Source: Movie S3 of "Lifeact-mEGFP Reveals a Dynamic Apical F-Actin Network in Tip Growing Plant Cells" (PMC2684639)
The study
Pollen tubes and moss protonemata elongate at one end, by tip growth, which requires actin. Earlier live actin probes often disturbed growth or labelled the tip poorly, and fixed cells gave conflicting pictures. The authors test Lifeact-mEGFP, a 17-amino-acid yeast peptide fused to a green fluorescent protein, in moss and in lily and tobacco pollen tubes.

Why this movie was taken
It is the lily example in a set of time lapses of growing cells. A Lilium formosanum pollen tube transiently expresses Lifeact-mEGFP from a pollen promoter after particle bombardment; no drug is added. The single greyscale panel shows the probe: brighter means more Lifeact-mEGFP, which labels filamentous actin but can also bind unpolymerised actin, so diffuse signal need not be filaments. Laser scanning confocal images of the medial plane, one frame every 3 s for 96 s; clock printed in the frames. Scale bar 10 µm. The tube's rounded end is on the right.

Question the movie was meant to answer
How is actin arranged in the tip and the rest of the tube, and does this arrangement change over time?

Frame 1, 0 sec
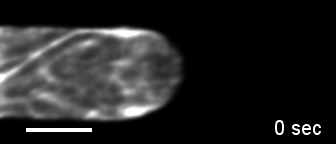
A lily pollen tube grows only at its dome, where secretory vesicles fuse and add membrane and wall material while turgor stretches the soft apical wall. In work on other pollen tubes, myosin carries organelles and vesicles along long actin cables in the shank, giving a reverse-fountain flow (forward along the cortex, back through the core). A dense cortical actin fringe just behind the apex is thought to focus vesicle delivery, and the apex itself holds few, short-lived filaments. The movie asks whether Lifeact-mEGFP reveals this layout in a living tube and how quickly it reorganises.

Here the tube, about 14 µm wide, already shows distinct actin zones. Lifeact-mEGFP is strongest along both flanks roughly 5–12 µm behind the apex, which in this medial plane fits a cortical fringe cut in section. A thick cable runs obliquely from the shank and meets the cortex near one side of that fringe, and thinner strands mesh through the cytoplasm around dark spaces, probably organelles. The extreme apex is dim and mostly diffuse, with a few faint spots at its edge; these could be short filaments, but the haze may include unpolymerised actin or free probe. Whether the tube is elongating cannot be judged from one frame.

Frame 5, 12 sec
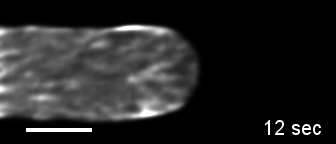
The tube is elongating: its dome advances about 2.5 µm in 12 s, near 0.26 µm/s for the first 6 s and 0.16 µm/s for the next 6 s. These rates are within or close to those reported for healthy lily tubes, so the probe has not stopped growth. The cortical fringe keeps its place behind the moving apex, its bright flanks shifting forward by a broadly similar distance. A fringe fixed to the wall would have been left behind, so actin is probably being added at its front and lost at its rear.

Inner actin is far less stable. The oblique shank cable fades within about 6 s, either dismantled or carried out of this thin focal plane; only a fainter strand lies near its path at 12 s. In the subapex, thin lengthwise strands approach the apical membrane at 3–6 s, give way to spots by 9 s, and are replaced by a forked array fanning toward the dome. Such turnover could keep vesicle routes changing, though vesicles are unlabelled here. The extreme apex stays dim.

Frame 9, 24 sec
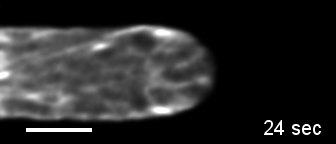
The tube nearly pauses, then speeds up, while its actin is rebuilt around the moving dome. Growth dips to about 0.1 µm/s at 12–15 s and recovers to 0.2–0.25 µm/s, adding about 2.3 µm in all. Both flanks of the cortical fringe advance about 2 µm, supporting turnover at front and rear, but the fringe also changes shape. On one flank, a bright spur leans inward and backward from the cortex at 15–21 s, then gives way to a compact cortical patch by 24 s. Its bundles may be shortening, or swinging out of the focal plane. On the opposite flank, the brightest band loses its rear and shrinks from about 8 to 4 µm.

Subapical strands turn over faster. The forked array is gone by 15 s, replaced by spots and short pieces; by 24 s a mesh links the flanks, and a curved strand runs forward to a bright spot within 2 µm of the apical membrane. The apex is therefore actin-poor but not always filament-free.

On the opposite side, short oblique segments lengthen into a nearly continuous shank cable joining the fringe by 24 s. End-to-end bundling could do this, as could a cable drifting into focus.

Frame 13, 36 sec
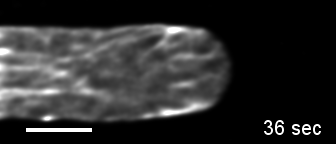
The tube slows again while its two cortical flanks remodel differently. It adds about 2.5 µm, nearly 0.3 µm/s to 30 s but only about 0.13 µm/s from 30 to 36 s. On one flank, the compact patch becomes a band about 7 µm long: its front gains about 3 µm, slightly more than the dome, while its rear hardly moves after 27 s. Front assembly is thus probably outrunning rear loss here, so the two need not stay balanced over seconds. The band's rear leans inward at 30–33 s and lies against the cortex by 36 s. The opposite patch advances about 2 µm and ends with its own inward, backward spur, so such spurs recur.

The subapical mesh and its spot near the membrane do not persist; by 36 s two lengthwise streaks lie behind a still-dim apex.

In the shank, a strand crosses between cables at 30 s only, while several axial cables become prominent. Bundling, sliding or movement through focus could explain this.

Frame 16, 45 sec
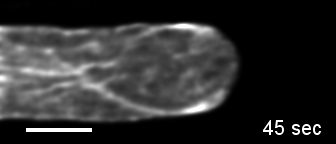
The tube's actin now links fringe to shank more completely: cortical cables converge on a central node about 24 µm behind the apex, where axial shank cables meet. One oblique cable joins the first flank, the side that carried the inward spur at 36 s, to the node at 39–42 s; a faint strand on the opposite flank at 42 s becomes a strong continuous cable by 45 s, as the first weakens near the node. Bundles may be assembling along these paths, or rotating into the focal plane. The funnel shape suits a reverse fountain returning through the core, but no cargo is labelled to show it.

Growth stalls at 36–39 s, with almost no advance of the dome, then resumes near 0.23 µm/s, adding about 1.3 µm in all. With the earlier dip around 12–15 s, this suggests an oscillation. On the opposite flank, whose rear had lagged, the bright band now shortens from behind as its front advances, so rear loss is probably catching up.

The first flank's inward spur no longer stands apart at 39 s, when the oblique cable meets the fringe there. The two subapical streaks are still bright at 39 s but break down by 42 s, leaving an oblique strand, then spots and fine mesh, while the apex stays dim.

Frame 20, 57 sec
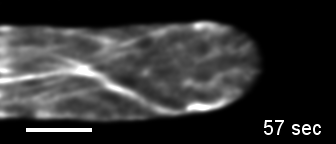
The tube speeds up again, advancing about 3.2 µm in 12 s: about 0.13 µm/s to 48 s, then about 0.3 µm/s, which strengthens the case for a growth oscillation. Actin in the shank does not move forward with the tip: the cable node stays nearly in place, now about 27 µm behind the apex, while its links are remodelled. The first flank's oblique cable strengthens by 51 s, then breaks up near the node and fades. The axial cable brightens, and by 57 s it forms one thick, continuous bundle with the opposite flank's cable. Recruitment of filaments into that bundle is likely, though tilting into focus could contribute.

The first flank's fringe does not keep pace with the dome. Its front gains only about 1 µm while its rear recedes about 4 µm, leaving a short patch about 10 µm behind the apex, so loss is probably outrunning assembly there. On the opposite flank, an inward spur appears only at 48 s; the patch's front extends about 2 µm while its rear, after 54 s, stays put.

Subapical spots give way to a branched strand at 54 s, then a wavy lengthwise one nearly reaching the still-dim apical membrane.

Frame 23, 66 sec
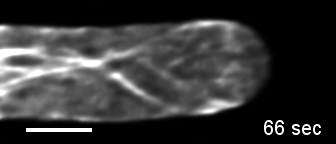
The tube is switching which fringe flank its core cables serve. By 60 s the opposite flank's thick bundle has weakened at the node while a strand from the first flank joins it. By 63 s the two are separate, and by 66 s the opposite cable ends bluntly about 3 µm short of the node, its end drawn toward its own flank. Severing or lost crosslinks could do this; so could the link tilting out of focus. The bright node remains where several shank cables merge, so it probably persists by exchanging bundles.

Growth stays near 0.3 µm/s to 60 s, then slows to about 0.1 µm/s, adding 1.4 µm in 9 s. This is a third slowdown, after those near 12–15 and 36–39 s, which supports oscillation.

Fringe behaviour also swaps: the opposite patch's rear catches up, while the first flank's patch lengthens into a band by 66 s, an inward strand at its leading end. A branched strand behind the apex at 63 s breaks into spots by 66 s, but an oblique core strand persists. The extreme apex stays dim.

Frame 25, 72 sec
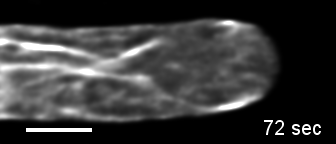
The tube's core cables do not settle on one flank. The node drifts toward the tip at 69 s as the first flank's strand thickens, then loosens by 72 s into two routes: an upper shank cable dimly meeting the first flank's strand, and an axial cable reconnecting, through a fainter oblique stretch, with the opposite flank. The switch in my last note was therefore brief. Lost crosslinking followed by rebundling is likely, though cables shifting through focus would look similar.

Growth stays near 0.1 µm/s to 69 s, then climbs to about 0.3 µm/s, another fast phase consistent with oscillation. The first flank's band shrinks from its rear to a compact patch about 3 µm long with an inward, backward spur. The opposite band's front gains about 2–3 µm while the dome gains 1.2, bringing it closer to the apex, so assembly there is probably outpacing growth.

At 69 s, a broken arc of strands and spots spans the subapex between flanks; by 72 s it gives way to diffuse mesh.

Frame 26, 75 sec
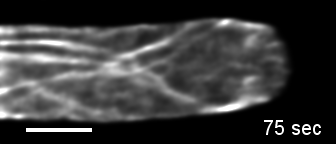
The tube's core actin now serves both fringe flanks at once. Two roughly parallel cables run from the node to the first flank, and the opposite flank's faint oblique link has become a clear cable reaching almost to the rear of its band. A third shank cable, only a faint oblique streak at 72 s, now joins the node. So much gained in 3 s suggests bundling of existing filaments, although movement into focus could contribute. The node shifts forward about 1.5 µm, so it is not anchored; rearranged crossings or pull from the new cables could move it.

The dome advances about 1.7 µm, nearly 0.6 µm/s and the fastest step yet, extending the fast phase that began after 69 s, though one interval is a rough measure. The tube wall laid down behind the dome keeps its place, so this is growth rather than drift of the whole cell. The first flank's patch becomes a band about 8 µm long, its front extending while its rear stays put, so assembly is probably outpacing rear loss. Inward pieces mark both flanks, and short strands reach the still-dim apex, supporting sparse, transient filaments there.

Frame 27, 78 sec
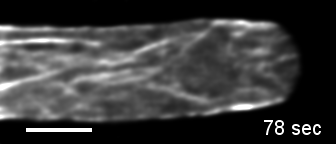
The tube's core actin comes apart at the node that had gathered the shank cables. The axial cable feeding it is replaced by patchy mesh, and the cable beside it now ends bluntly short of the former junction. What remains is separate, staggered bundles: one still pointing to the first flank, and a loose axial pair below it. Severing or lost crosslinking could do this within 3 s, but so many cables changing together makes a shift through focus hard to exclude. Remodelling is selective, since the first flank's second cable thickens and now meets the rear of its fringe band, while the opposite flank's cable persists, dimmer.

Growth stays fast, another 1.6 µm or about 0.5 µm/s, so losing the node does not coincide with slowing. The opposite band's front and brightest part move about 2 µm with the dome; the first flank's front gains less. Short strands crowd the subapex, and one oblique strand reaches the apical membrane, so filaments there remain sparse but not absent.

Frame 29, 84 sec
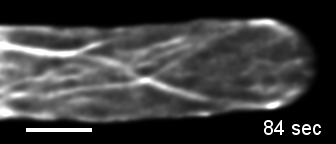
The tube's core actin regathers into an X-shaped node by 81 s, so the break in my last note was brief, which leaves a passing shift in focus more plausible. The opposite flank's cable brightens and, by 84 s, runs as the main link from node to subcortex. The first flank's links instead split into fainter, parallel strands. Behind the node, a shank cable thickens sharply; the fork where it divides toward flank and node moves forward about 6 µm in 3 s. Zippering of neighbouring bundles, or sliding along them, could do this without much new filament assembly, though focus could add brightness. The node itself moves forward about 2.7 µm, outpacing the dome, perhaps for the same reason.

Growth stays fast, about 2.3 µm in 6 s (0.4 µm/s). The first flank's band loses its rear faster than its front advances. The opposite flank's brightest actin moves about 4.3 µm, closing on the apex, as assembly probably shifts forward. Faint, changing strands still enter the dim apex.

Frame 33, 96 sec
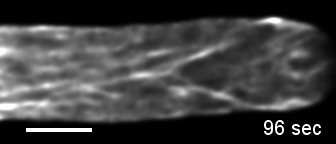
The tube takes its core actin apart and rebuilds it within 12 s. At 87 s a bright cable crosses from the opposite flank's shank cortex into the core; by 90 s only its rear remains, the X-shaped node is lost and the thick shank cable on the first flank's side has largely faded. A straight cable about 20 µm long reaches toward the first flank at 93 s, and by 96 s it forks, with a clear branch to the opposite flank. Disassembly and rebundling are likely, but the apical outline softens from 87 s, so the dome is probably tilting out of the focal plane and some losses may be optical. My 66 s idea of a lasting node now looks too strong: the convergence recurs about 24–28 µm behind the apex instead.

Growth peaks at 84–87 s, 1.4–2 µm in one 3 s step, and the dome gains roughly 3 µm by 93 s. It shows no further advance by 96 s, but the apex has reached the edge of the imaged field, so a true slowdown cannot be separated from tilting. The fringe keeps following the dome; the opposite flank's band breaks into prongs, then lengthens to about 8 µm. Changing subapical strands occasionally reach the dim apex. Overall, the fringe's position is fairly steady while its filaments and the core cables keep remodelling.

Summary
A lily pollen tube grows only at its dome. In other pollen tubes, long actin cables carry organelles and vesicles, and a cortical fringe behind the apex is thought to focus secretion. Here the tube kept elongating while expressing Lifeact-mEGFP, about 22–23 µm in 96 s (mean near 0.24 µm/s). It was slower around 12–15, 30–39 and 60–69 s, almost stalling at 36–39 s, and fastest from 72 to 87 s (about 0.5 µm/s). From 90 s the apex meets the edge of the field and loses focus, so its final speed is uncertain.

The fringe's brightest actin stayed centred roughly 6–11 µm behind the moving dome, so the fringe was probably assembling at its front and disassembling at its rear. The match was loose: at 45–63 s the first flank's front stalled and the dome outran it before the fringe caught up by 69 s. The two flanks lengthened, shortened and sent out inward spurs, often out of step. Most subapical strands formed and vanished within 3–6 s. From about 39 s, shank cables repeatedly met at a node and linked to either flank or both; before about 20 s that region lay near or beyond the rear edge of the field, so an earlier node cannot be excluded. The node broke up at 78 s, re-formed by 81 s, was lost by 90 s, and a new fork appeared by 96 s. The single focal plane means some of these changes may be cables moving through focus, especially after 87 s, when the dome probably tilts.

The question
Partly answered. Actin has three zones: mostly lengthwise shank cables, a cortical fringe, and an apex with dim, diffuse signal and few filaments. The fringe is clear on both flanks at 0, 36, 66, 75 and 96 s. The arrangement does change: the fringe's position relative to the tip holds within a few micrometres, but its shape, the subapical strands and the cable links are remodelled within seconds (compare 66, 75 and 96 s). In the same study's lily tube treated with latrunculin B, which barely grows, bright signal instead lines the dome and no such fringe is seen; this is a different cell, so it only suggests that the fringe needs dynamic actin. The movie cannot show whether the fringe is a complete ring, whether apical haze is polymer, or which cables were truly dismantled. With one tube and no unlabelled control, it shows growth with the probe, but not that growth is unaffected. In tobacco tubes, a related Lifeact probe left growth near normal at low expression but disturbed actin and growth at high expression (PMC5540898).

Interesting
1. Growth speed varies, with slow phases about 20–30 s and 5–6 µm of growth apart. Most lily tubes oscillate, with cycles averaging 39 ± 18 s and 6.3 ± 1.7 µm (PMC6092427), so these fit better by distance than by time. Actin assembly or secretion may oscillate with growth. Confidence is high that speed varies and low that it is periodic, since few cycles were recorded; no repeatable link between speed and fringe position is evident here. Test: record for several minutes and cross-correlate fringe intensity, exocytosis and growth rate.

2. Core cables converge about 24–28 µm behind the apex at 45, 66, 75 and 96 s, although individual nodes do not last. The node stays in place at 45–60 s, then shifts forward as the tip advances. A tip-linked process, such as the turning point of streaming or a local crosslinker, could set this distance. Confidence is moderate for the recurrence, low for the cause. Test: fast three-dimensional imaging with labelled organelles, and mild myosin or crosslinker disruption.

3. The flanks remodel independently while the tube's axis curves slightly, by only a few degrees. Unequal fringe actin might bias secretion and steer growth, or merely follow the bend. Confidence is low. Test: measure flank asymmetry before and after induced turning, or depolymerise actin locally on one flank.

